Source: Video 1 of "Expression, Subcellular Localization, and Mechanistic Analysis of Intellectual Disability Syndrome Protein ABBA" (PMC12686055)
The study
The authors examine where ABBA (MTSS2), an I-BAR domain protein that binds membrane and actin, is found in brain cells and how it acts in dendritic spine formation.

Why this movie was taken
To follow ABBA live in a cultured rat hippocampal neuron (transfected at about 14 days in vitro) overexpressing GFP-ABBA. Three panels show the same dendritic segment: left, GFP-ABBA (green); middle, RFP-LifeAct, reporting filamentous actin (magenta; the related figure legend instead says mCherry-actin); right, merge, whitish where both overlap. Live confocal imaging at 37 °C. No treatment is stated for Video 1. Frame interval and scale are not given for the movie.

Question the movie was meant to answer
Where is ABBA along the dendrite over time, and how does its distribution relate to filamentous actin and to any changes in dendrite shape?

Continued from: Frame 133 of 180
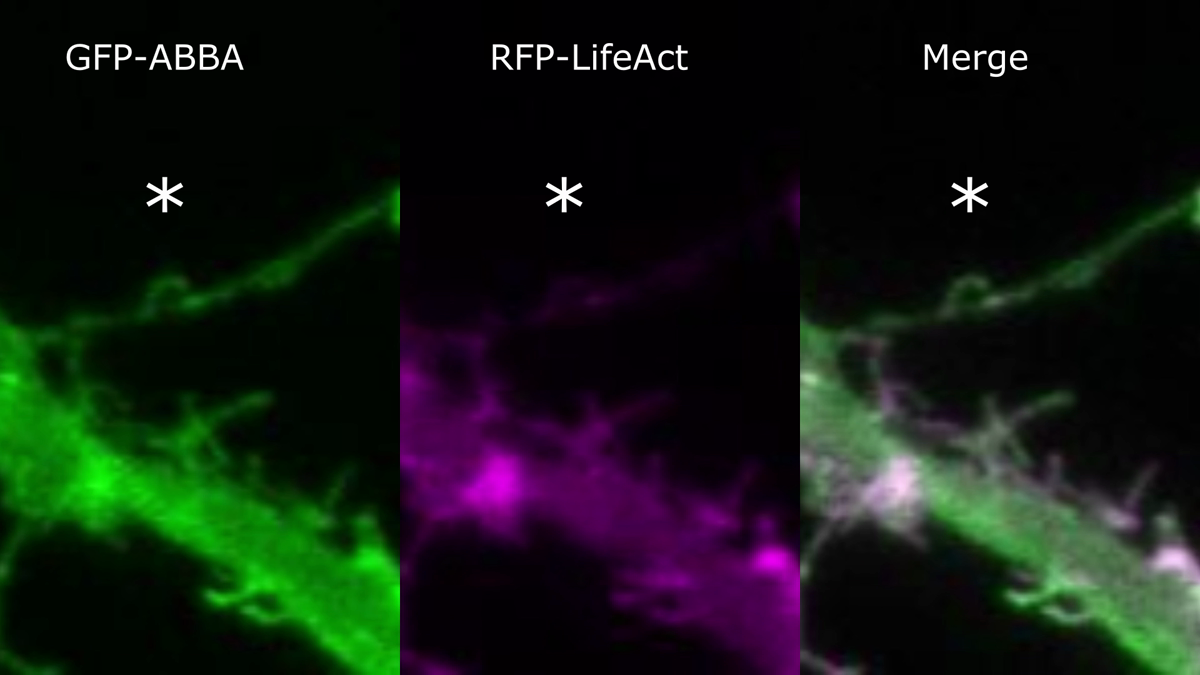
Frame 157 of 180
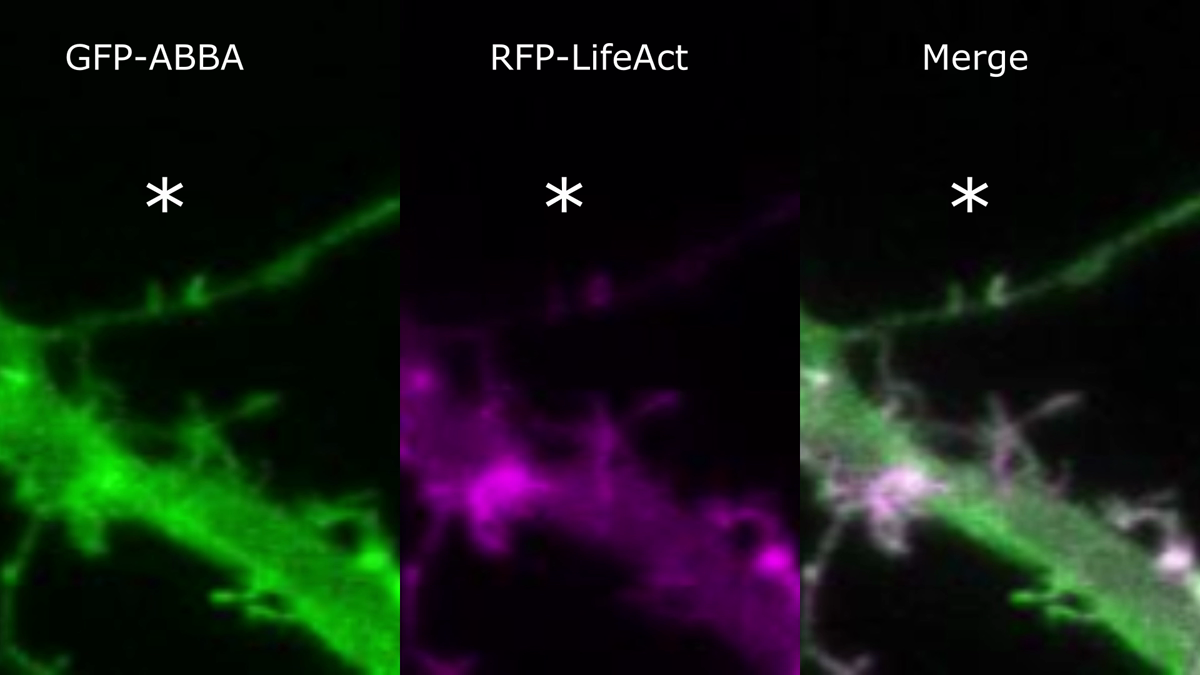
The slender neurite keeps rebuilding a pair of protrusions at the same site. The loop gains a hooked neighbour on its far side, the two become a tent-like arch with a bright spot at the far foot, and the arch then opens into two short upright processes. This repeats the pair-to-arch change of frame 126 in reverse, favouring slender processes that bend and touch over a veil. The far process has more of both ABBA and LifeAct, perhaps reflecting stronger local actin assembly.

On the dendrite, the upstream clump pushes out a blunt downward lobe containing both markers while its LifeAct core persists, as expected if the reservoir feeds new growth. The branched filopodium keeps its outer arm, raises an upright spike that later shortens, and ends with a LifeAct-rich stalk. Near the slender neurite, a small ring-shaped process beside the filopodium that reaches it becomes clear in both markers and then fades. Downstream, spikes give way to a loop beside the edge patch. The lower prongs keep LifeAct along their inner parts for most of this interval, and around frame 145 a LifeAct-rich, ABBA-poor spike points briefly away from the shaft at their base. LifeAct then largely leaves the prongs while ABBA remains, again separating ABBA retention from dense filaments.

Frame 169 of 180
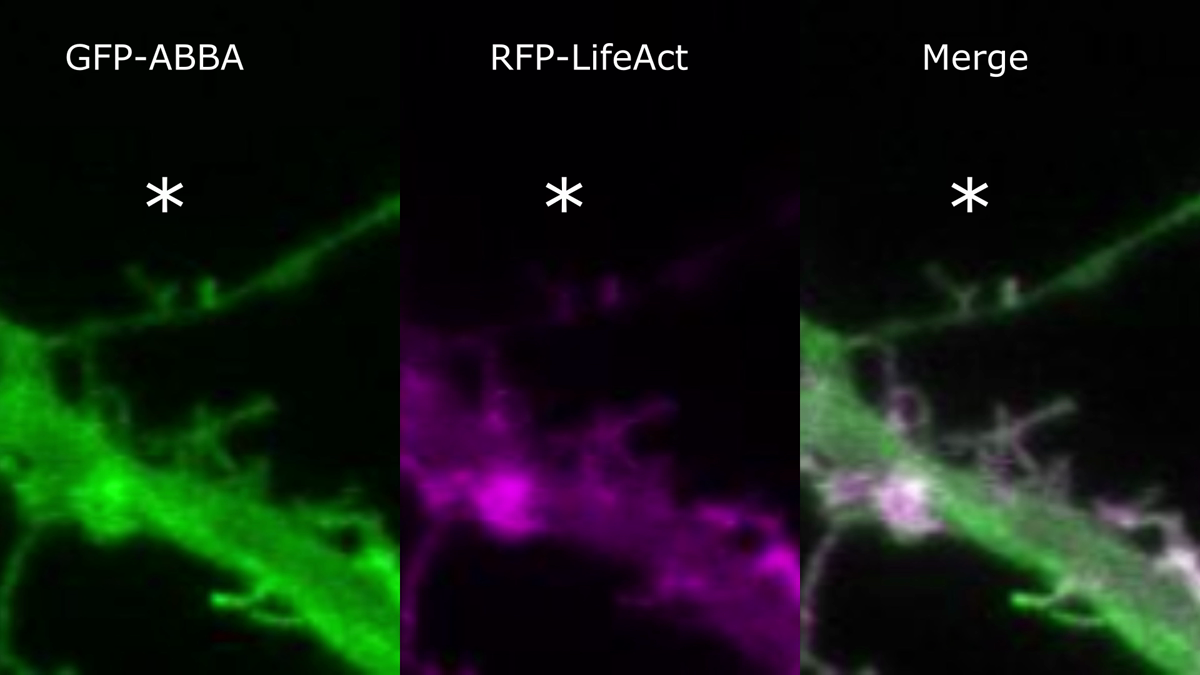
The slender neurite now grows a branched protrusion from its established site. The process nearer the dendrite junction first dims in both markers, then becomes a Y with a thin arm reaching away from the neurite, while the far process stays a short, bright stub. I suggested at frame 157 that the far process's brighter signal might mean stronger assembly, but the dimmer one branched, so marker amount does not predict growth here. The new arm carries ABBA and faint LifeAct, probably a few filaments in a very thin process.

On the dendrite, the upstream clump's lobe narrows and then rounds back into a compact mass around its LifeAct core, perhaps by retraction or contraction. Above it, the small ring-shaped process beside the filopodium near the neurite becomes clear again, now with ABBA along its whole outline and LifeAct strongest at its base. A lower prong extends as a kinked process with ABBA throughout and weaker LifeAct along it, then shortens to a hook with a bright ABBA tip that contains almost no LifeAct. The branched filopodium again keeps its outer arm while its base rearranges.

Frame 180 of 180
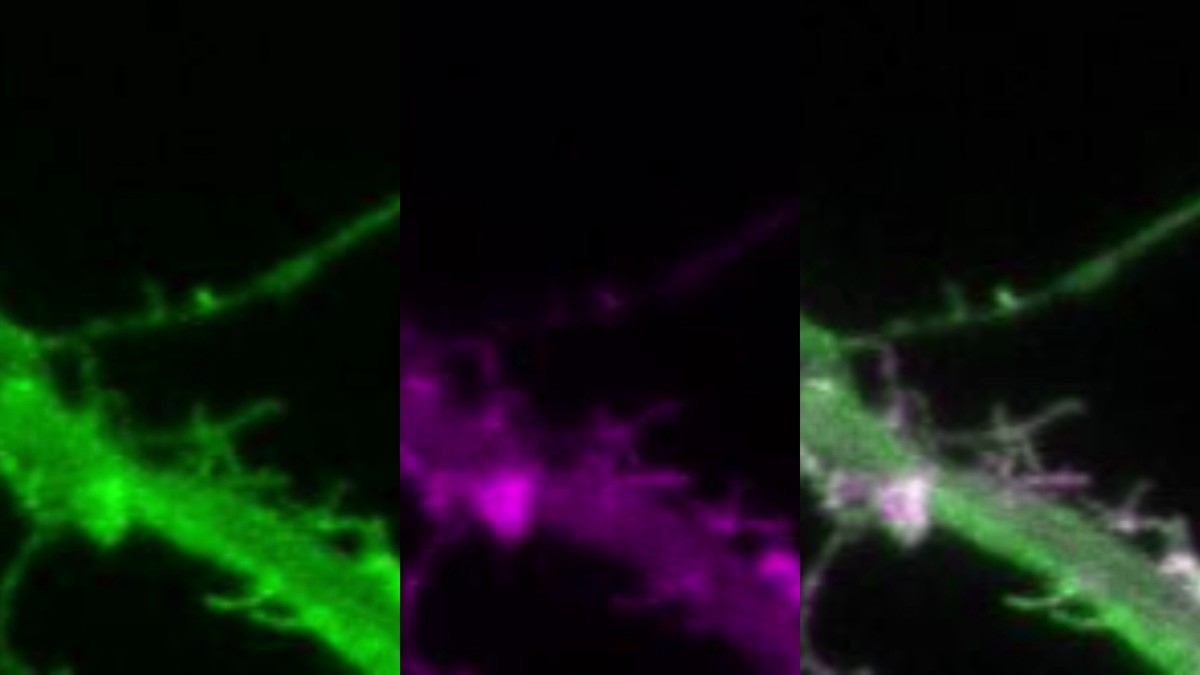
The slender neurite withdraws its newest growth but keeps the site where it formed. The Y-shaped process loses its long arm and leaves a short spike with faint ABBA and almost no LifeAct, while the neighbouring stub shrinks to a compact spot holding both markers. Filaments probably disassembled in the arms while a small pool stayed at the base, close to the state at frame 103 when the site first appeared, so no stable spine-like structure forms here.

On the dendrite, the upstream clump pushes its lobe down again as a tapered wedge of both markers, and the ring-shaped process above it shrinks to a short arc. The filopodium beside that arc still reaches the slender neurite, as it has since about frame 55, so it is one of the few protrusions that last. The branched filopodium keeps its outer arm and raises a short spike, while a LifeAct-rich, ABBA-poor bar appears beside its base. The lower prong's hook straightens into a thinner, dimmer process, with LifeAct weakest at its tip.

Over the movie, ABBA accompanies most protrusions without matching filament density. Separating curved-membrane binding from cytoplasmic volume would need a volume marker, and the sampling cannot show whether ABBA drives the remodelling.

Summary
The dendrite keeps a stable shaft while actin turnover, probably polymerisation, bundling and disassembly, continually reshapes its thin protrusions. At frame 1, LifeAct concentrates in filopodia and edge clumps, whereas ABBA fills the shaft and also enters the protrusions. By frame 25 the upper loop has opened into a branched filopodium, whose outer arm then persists to frame 180 while its base is repeatedly rebuilt. The upstream clump on the lower side pushes out a spike by frame 19, loosens around frame 61, is compact by 91, gains both markers through about 121, and later extends and withdraws a lobe around its lasting LifeAct core. Another filopodium reaches the slender neurite by frame 55 and stays to the end. That neurite gains a spot of both markers at frame 97, then forms paired processes and an arch (to 126), a loop (133), the pair again (157) and a Y-shaped branch (169). By frame 180 it has only a short spike and a compact spot. No protrusion visibly matures into a headed spine. A long curved process below the upstream clump enters view from frame 91 as the neuron drifts across the field, so it is not evidence of growth. The movie holds thirty distinct images, each shown for six frames; their true spacing is unknown.

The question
The movie answers this partly. ABBA is present throughout the shaft and in most protrusions, and it overlaps LifeAct best in edge clumps and many filopodia (frames 1, 61). The match is incomplete: lower prongs often hold ABBA with little LifeAct (91, 103, 157), though LifeAct refills them at times (127–151), while fine upper strands and a bar are LifeAct-rich and ABBA-poor (91, 180). ABBA follows shape changes, being present in new arms and at the slender neurite's site once these are visible (37, 97–169). The sampling cannot show which protein arrives first. In the companion movie with latrunculin B, LifeAct peaks drop by about a third and remodelling slows, yet ABBA-filled protrusions remain, so ABBA can stay in existing protrusions when filaments are reduced. Without a volume marker, membrane enrichment cannot be separated from soluble protein; without a cell lacking extra ABBA, its causal role remains untested.

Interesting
First, the slender neurite repeatedly builds and dismantles protrusions at one site (frames 97–180). A retained actin-nucleating or adhesive patch could specify it. I am confident of the recurrence, not the cause. Faster imaging with Arp2/3, formin and synaptic markers, plus Arp2/3 inhibition, would test this.

Second, neighbouring protrusions differ persistently in LifeAct-to-ABBA ratio: in every distinct image it is roughly 0.15–0.4 in the lower prongs, 0.5 in the shaft and 0.7–1.0 in the upper strands. They could differ in membrane lipids, filament type or thickness. I am confident of the difference but not its cause, since focus and marker brightness contribute. Ratio imaging against a cytosolic volume marker, with a membrane-binding ABBA mutant and a PI(4,5)P2 probe, would help.

Third, the upstream clump keeps a LifeAct core throughout, and that core's excess over the shaft rises by about half while its edges remodel. It may be a filament reservoir or a developing postsynaptic site. Its persistence is clear; its function is a guess. Photoactivatable actin would measure turnover and export into processes, and PSD-95 labelling would test for a synapse.

